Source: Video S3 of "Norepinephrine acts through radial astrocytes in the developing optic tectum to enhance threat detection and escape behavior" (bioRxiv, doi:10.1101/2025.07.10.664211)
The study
The authors image the optic tectum of living albino tadpoles while showing visual stimuli and applying drugs, and ask how NE and radial astrocytes affect visual processing.

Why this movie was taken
It compares visually driven activity before and after NE. The tadpole (stage 46-48, paralysed, in agarose) expresses the calcium sensor GCaMP6s from injected mRNA, in both tectal neurons and radial astrocytes; grey signal, brighter when calcium rises. Left panel: BASELINE; right panel: NE (100 µM, applied through a small opening in the skin). One eye sees a screen and the contralateral tectum is imaged by two-photon microscopy, per the methods in a single optical section about 224 µm wide. Two stimuli alternate, about 20 s apart: 25 small drifting black dots (1 s), and a loom, a black circle expanding to fill the screen in 1 s. Exact stimulus times in this clip are not stated. The printed clock runs from 1 to 43 s, about 1 s per frame; no scale bar is visible.

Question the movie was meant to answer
How do tectal cells respond to dots and to loom at baseline and with NE, and do the two conditions differ?

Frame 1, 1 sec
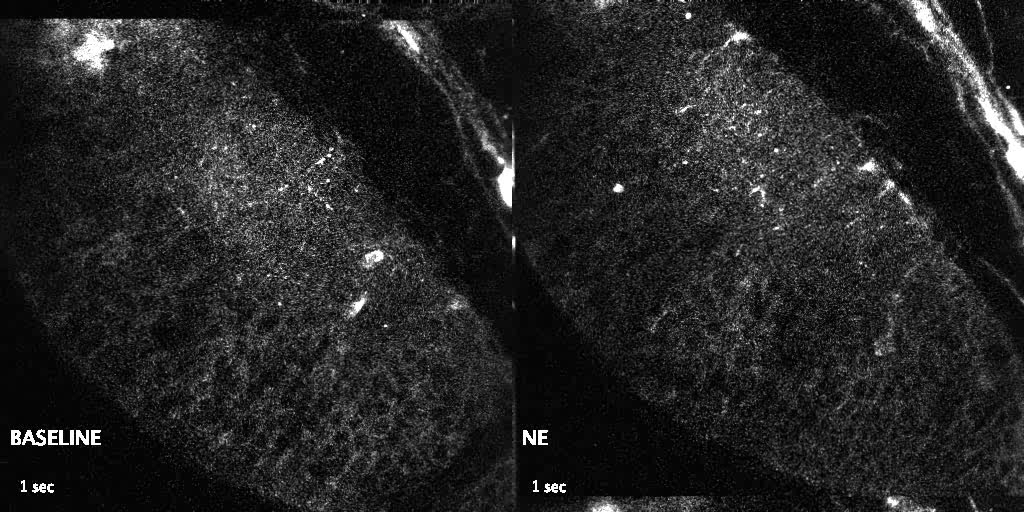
The optic tectum is the tadpole's main visual centre. Retinal axons from the opposite eye synapse on tectal dendrites in the neuropil, the finely textured zone beneath the outer (pial) surface; neuronal somata pack the deeper region, visible here as dim rings around darker nuclei. Radial astrocytes are known to have somata near the ventricle and a long process crossing the neuropil to endfeet at the pia, with fine branches contacting synapses. GCaMP6s fills both cell types, so position, shape and timing must separate them: neuronal responses should rise within about a frame of a stimulus, while astrocyte signals are typically slower and longer. In other systems, NE raises astrocyte calcium through adrenergic receptors and alters neuronal gain. The experiment asks whether it changes responses to dots and to loom, a predator-like threat.

At this moment both tecta look largely quiet, with low, grainy signal and no synchronous activation across neuropil or somata. At baseline, two isolated cells and a patch at one end of the tectum are bright. With NE, short processes and puncta stand out in the neuropil, and bright patches line the pia, probably radial astrocyte endfeet. One frame cannot distinguish raised calcium from stronger expression, and the imaged planes do not match exactly.

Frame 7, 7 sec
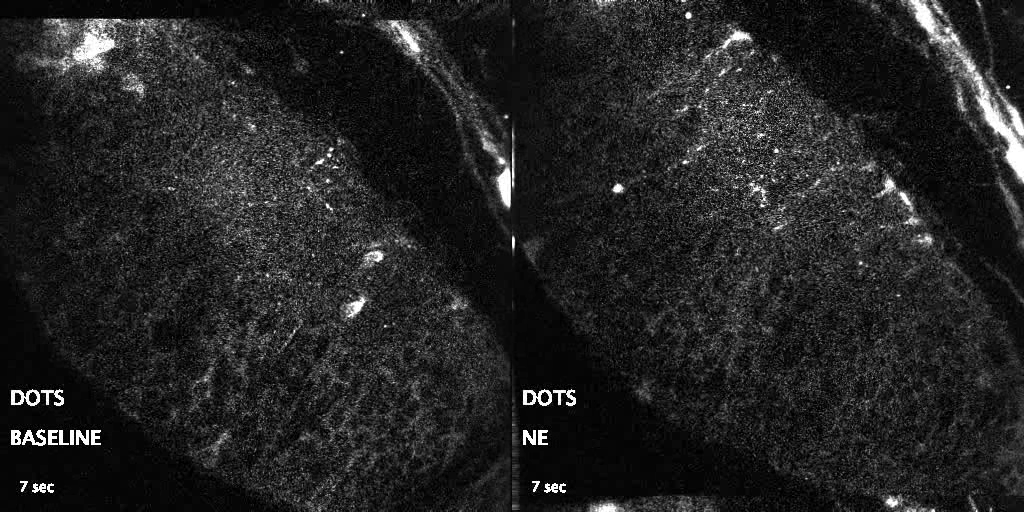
Both tecta show only scattered, spontaneous calcium activity in the run-up to the stimulus. The DOTS label first appears at 7 s, so nothing before it can be a response to these dots, and neither neuropil nor somata have brightened together yet. GCaMP6s may not have had time to report spikes within this frame.

At baseline, a soma in the deep cell layer and a process running from it toward the neuropil brighten by about 3 s, stay raised for a few seconds, then fade. A tectal neuron with its primary dendrite or a radial astrocyte could look like this; the slow time course alone does not decide.

With NE, one pial patch dims around 5 s as neighbouring patches farther along the pia brighten. Nearby landmarks stay fixed, so these are probably asynchronous calcium changes in separate astrocyte endfeet rather than drift. This suggests that at least some of the pial signal noted earlier is activity, not just stronger expression.

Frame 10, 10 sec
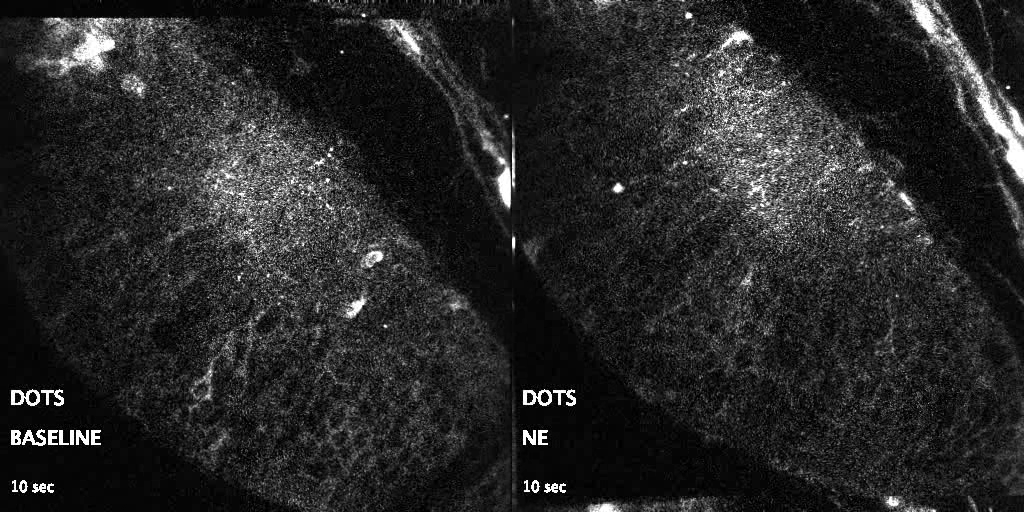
Visual input now appears to drive both tecta: at 10 s calcium rises together across much of the neuropil, where retinal axons excite tectal dendrites. The rise appears in the same frame in both, and with NE its first step is at least as large as at baseline. Its speed and diffuse spread fit summed activity in many fine dendrites, plus retinal terminals if they carry GCaMP6s; astrocyte branches may contribute. NE clearly does not abolish the dot response or delay its onset, but one trial in slightly different planes cannot rank the two conditions.

Few somata join in. At baseline, a ring-shaped deep soma and its process toward the neuropil brighten at 8-9 s along with a small strip of inner neuropil, while the neuropil as a whole stays at its resting level. This is the same cell that was active at 3-5 s, before the label, so its activity is probably spontaneous and its shape marks it as a tectal neuron. With NE, one slender profile below the neuropil brightens clearly at 10 s, probably a primary dendrite, while several pial patches fade, unlike the neuropil.

The delay suggests that the label at 7 s may precede the actual dots.

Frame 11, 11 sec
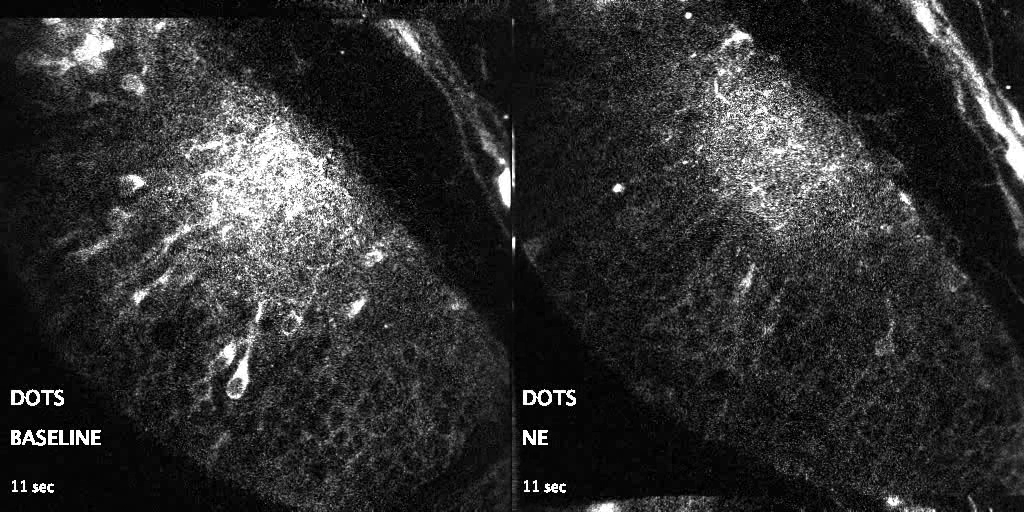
The dots now recruit whole tectal neurons at baseline, not just the neuropil. Within one frame the neuropil signal nearly doubles, so its rise above rest grows about fourfold, and several previously dim cells light up, including a ring-shaped soma around a dark nucleus with a thick process running to the neuropil. That shape and rapid, shared onset fit tectal neurons and their primary dendrites. Retinal input, perhaps amplified by recurrent excitation, probably drove them to spike, opening voltage-gated calcium channels in soma and dendrite. The neighbouring deep cell that was active by 9 s fades as these cells rise, strengthening the case that its activity was spontaneous.

With NE, the neuropil gains only modestly, reaching about 60% of the baseline rise although it began no later. One slender process brightens further, and a single small soma with a thin process rises weakly; no soma responds as strongly as at baseline. NE may be weakening retinal transmission or tectal excitability, directly or through astrocytes, but plane, expression, stimulus timing and trial-to-trial variation remain alternatives. The pial patches show no comparable surge, so this fast phase looks mainly neuronal.

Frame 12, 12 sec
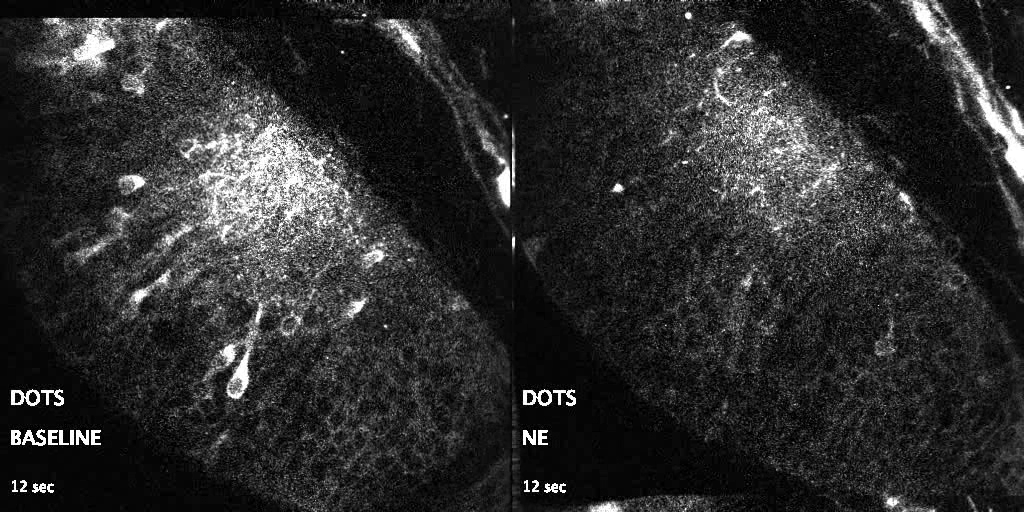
The dot response has passed its peak in the neuropil, while the recruited neurons hold or still gain calcium. At baseline, the neuropil loses about a sixth of its rise, yet the deep ring-shaped cell brightens further in its soma while its primary dendrite holds, and several other somata and processes stay bright. This probably means synaptic drive is waning after the brief stimulus. Fine neurites, with their high surface-to-volume ratio, generally gain and clear calcium faster than somata, and GCaMP6s's slow decay prolongs both signals. Some continued firing in the cells cannot be excluded.

With NE, the smaller neuropil response loses nearly a third of its rise, and the slender process below it fades. The small soma with a thin process toward the neuropil, which rose faintly at 11 s, holds its weak signal, so cellular recruitment is weak rather than absent. A thin, curved process near one end of the neuropil becomes clearer as its surroundings dim; it could be a dendrite or an astrocyte branch. The pia still shows no coordinated rise, so a delayed astrocyte response to the dots is not yet evident.

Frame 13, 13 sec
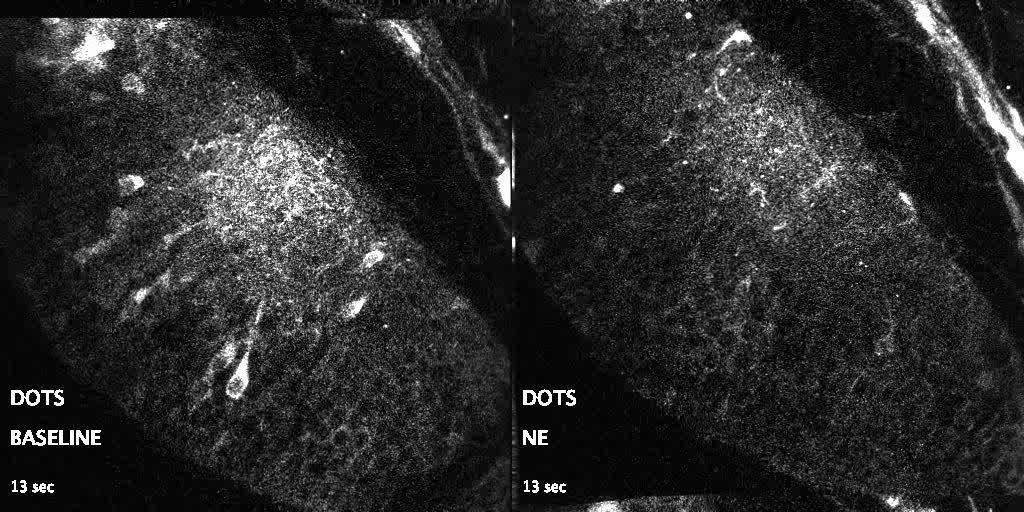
The dot response keeps decaying in both tecta, but cells at baseline clear calcium at different rates. The neuropil there loses nearly a third of its remaining rise while staying above its pre-stimulus level. The deep ring-shaped neuron loses only about a tenth in its soma, and two cells toward the pial side stay bright. In contrast, a weaker ring-shaped soma near the neuropil loses almost half of its rise in one frame and several slender processes fade. The neuropil-first decay described at 12 s is therefore not a general rule: the weakly driven cell clears at least as quickly, while the persistent ones probably fired more spikes, hold more sensor or are still firing.

With NE, the modest neuropil signal declines and the faintly recruited soma fades only slowly, keeping most of its small rise, so this trial shows no delayed neuronal recruitment so far. Short, branched segments at the inner neuropil stand out again as the diffuse signal recedes, and a thin streak running toward the pia brightens slightly. The streak could be a local astrocyte event, but it is too isolated to count as an astrocyte response to the dots; the pial patches keep their levels or fade.

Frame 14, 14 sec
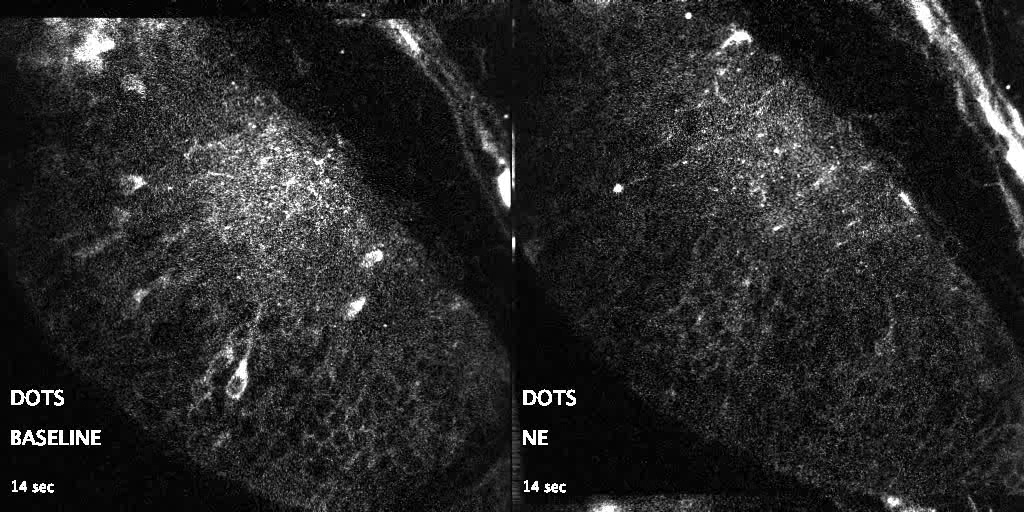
The baseline tectum is clearing the calcium left by the dots, and nothing new is recruited. Its neuropil dims again but stays above its pre-stimulus level, so fine branches emerge from the diffuse signal; they could be dendrites, retinal axons or astrocyte processes. In the deep ring-shaped neuron, the primary dendrite loses about half of its remaining rise while the soma loses about a quarter. Within one cell, this fits faster clearance in a thin process than in the soma. The weaker cell and process on the opposite flank of the neuropil also dim, whereas the two cells toward the pial side barely change, so recovery still differs between cells.

With NE, the already small neuropil signal falls slightly and no soma lights up. The branched segment at the inner neuropil is regaining the contrast it had before the dots, so it is a structure with steady signal rather than a new calcium event, while a few short streaks remain nearby. The bright pial patch persists without its neighbours joining, so there is still no coordinated astrocyte response.

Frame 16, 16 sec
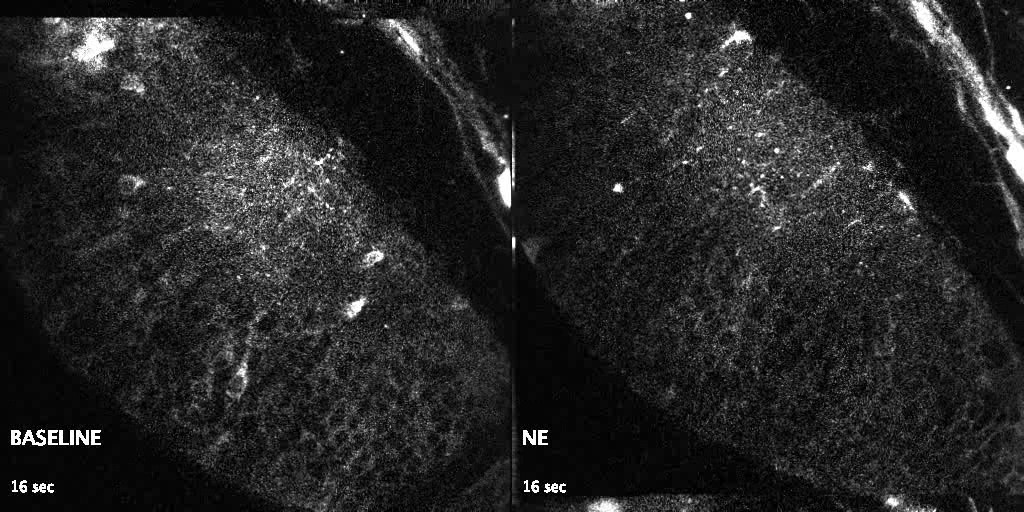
The baseline tectum has now cleared most of the calcium left by the dots, including much of that in its most strongly driven deep cell. The ring-shaped neuron's soma has faded smoothly since 13 s, losing roughly 30% of its remaining rise each second, so by 16 s only about a third of its peak is left. The neuropil fell at a similar or slightly faster rate from a peak one frame earlier. A short burst at the stimulus followed by slow calcium and GCaMP6s decay is therefore enough to explain the tail; continued firing is not needed. On the opposite flank, one weaker cell has nearly vanished while another keeps almost half of its rise. The two pial-side cells barely change, so their brightness probably reflects high sensor content or resting calcium more than a dot response.

With NE, the diffuse neuropil signal sinks further, exposing puncta and short branches. The branched segment at the inner neuropil is back to the contrast it had before the dots, so it is uncovered rather than newly active. Pial patches show no coordinated rise by the time the DOTS label disappears, so this trial shows no clear astrocyte response to dots.

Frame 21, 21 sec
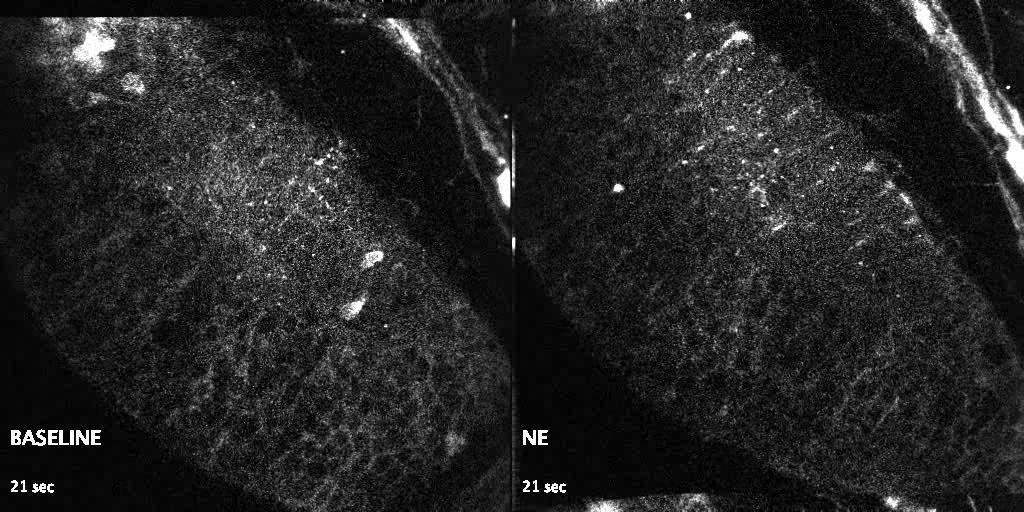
The baseline tectum returns to rest between stimuli, with only isolated activity left. The deep ring-shaped neuron keeps fading until soma and dendrite are barely separable from their neighbours by 20-21 s, and the last cell on the opposite flank fades over the same period. A different soma, at the far end of the deep layer, starts to rise at 18 s, peaks at 19 s and then decays; a soma beneath the two pial-side cells brightens weakly in the same frame. With almost no accompanying neuropil rise, these are probably spontaneous. The two pial-side cells stay bright, supporting the view that theirs is not a dot response.

With NE, the neuronal layer stays quiet while short streaks, many aligned toward the pia, are plain in the neuropil. Along the pia, the patch that stayed bright throughout the dot response is joined by a neighbour on one side at 18 s and by another on the other side at 21 s, making a row. These are probably radial astrocyte branches and endfeet with local calcium rises. The first of these neighbours was also bright at 1 s and 6-9 s, which suggests recurring activity, perhaps promoted by NE, but a slow, delayed effect of the dots cannot be excluded.

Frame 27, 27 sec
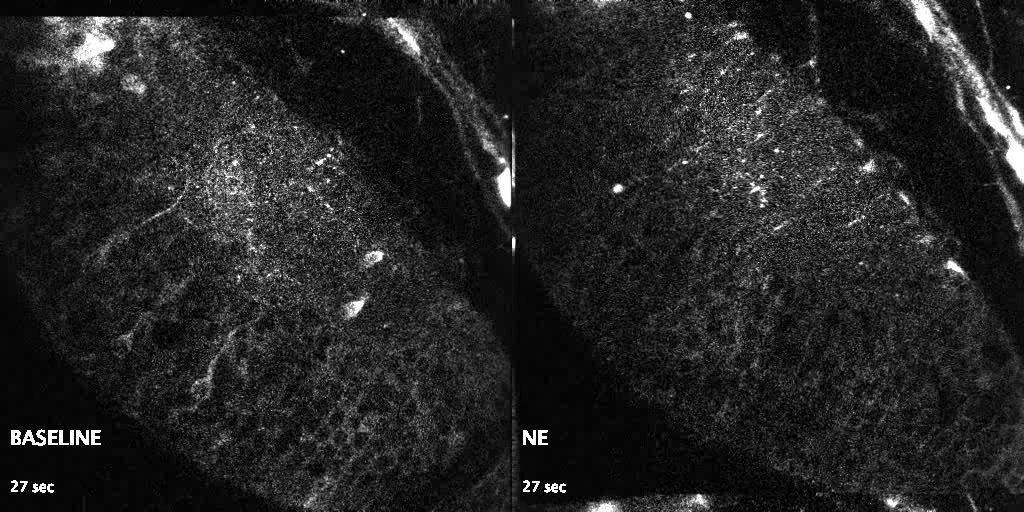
The baseline tectum goes from rest to a fresh bout of neuronal activity, before any stimulus label appears. The far-end soma fades by about 25 s; then at 26 s the deep neuron that was active at 3-5 s and 8-10 s fires up again, brightening with its primary dendrite and the inner neuropil. By 27 s a long process entering the neuropil and a smaller soma with its process are bright too, while the first cell dims slightly. Their form and fast onset fit tectal neurons and dendrites. The dot response began at 10 s, so a stimulus spacing of roughly 20 s puts the loom near 30 s, and this cell has already fired twice without a stimulus response around it. The bout is therefore probably spontaneous; strong recurrent excitation is known to support such activity in the tadpole tectum [PMC5121234].

With NE, no neurons join in. Instead, pial patches brighten in sequence: after the patch that lit at 18 s, the signal steps along the pia at 21-22 s, 22-23 s and 24 s as patches behind it dim. It covers roughly 45 µm in 6 s, about 7 µm/s, which suggests calcium activity spreading between neighbouring astrocyte endfeet. A thin process appears outside the pia from 22-23 s, but the resting somata keep their pattern, so a lasting focus shift is unlikely.

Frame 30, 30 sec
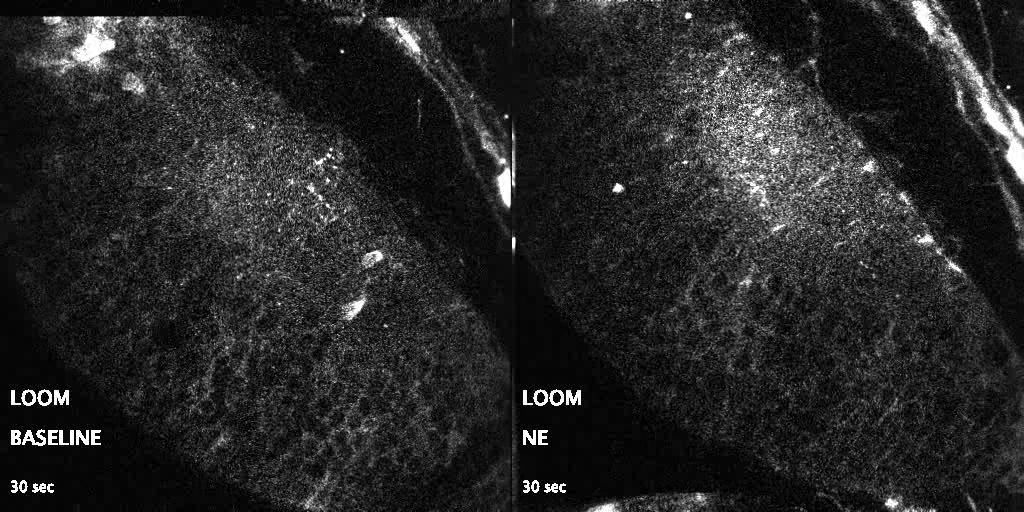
The NE-treated tectum switches on as the LOOM label first appears: at 30 s its neuropil brightens by about half in one frame, from near rest at 29 s. A calcium rise this fast and diffuse fits retinal drive onto many tectal dendrites. Just below the neuropil the slender profile that led the dot response lights up again, probably a primary dendrite or soma, but no clear group of cell bodies joins yet. This first step is only a little larger than the first step to dots, so loom and dots cannot yet be told apart.

The baseline neuropil does not rise. Its earlier bout decays from 28 s, and the recruited neurons and long process are nearly lost by 30 s, so that bout was probably spontaneous. It may have left the circuit partly refractory, or its loom response may simply come later. The NE response begins 20 s after the dot response, matching the stimulus spacing, which again suggests that the DOTS label came early.

With NE, a slender process aligned toward the pia brightens at 28 s and shortens afterwards, probably a local event in an astrocyte branch. Pial patches change piecemeal, with no surge matching the neuropil, so this rise looks mainly neuronal.

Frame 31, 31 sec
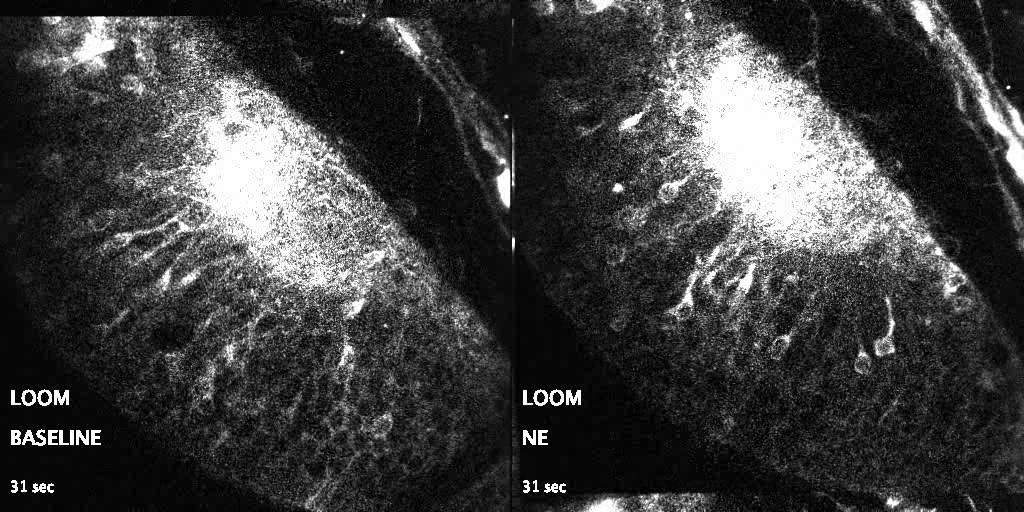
The loom now drives both tecta far harder than the dots did. At baseline, the neuropil goes from near rest to display saturation within one frame, so the circuit was not refractory after its earlier bout; its response simply became visible a frame after that with NE. Many slender processes fan out from the inner neuropil toward the deep layer, some joined to somata, as expected of tectal neurons whose primary dendrites receive strong, synchronous retinal input and which then probably spike.

With NE, the neuropil also saturates, over a somewhat larger area, and several ring-shaped somata light up along with their dendrites. This argues against the general loss of retinal transmission or excitability suggested at 11 s: NE may instead spare or favour loom over dots, though this is one trial, and saturation prevents ranking the peaks. Ring-shaped cells near the pia brighten too, but glare may hide endfeet, so an astrocyte contribution cannot be judged yet.

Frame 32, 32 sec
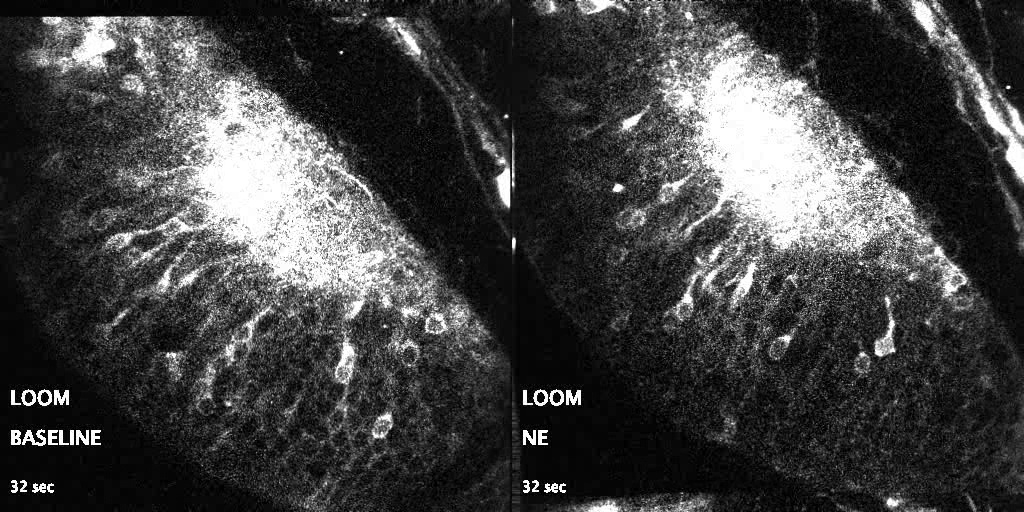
The loom response at baseline spreads from neuropil into cell bodies, while with NE the neuropil has begun to wane at its edges. At baseline, the neuropil stays saturated at its core and brightens toward the far end of the tectum, where its responding area catches up with that under NE. A cell there whose thick primary dendrite led at 31 s now shows a bright soma ring, a deep soma brightens further, and two ring-shaped cells near the pial side light up, one of them from rest. This dendrite-then-soma order fits synaptic drive leading to spiking, although calcium signals also generally rise more slowly in somata, which have less membrane per volume.

With NE, the saturated area of neuropil shrinks by about a sixth, yet nearly all responding somata hold or gain signal, and the neuron with a long primary dendrite brightens further. Somata therefore peak no earlier with NE than at baseline; the somatic advantage NE seemed to have at 31 s was at least partly its one-frame lead in onset. A thin curved process stands out beneath the baseline pia, of uncertain cell type; neither pia shows a coordinated endfoot rise.

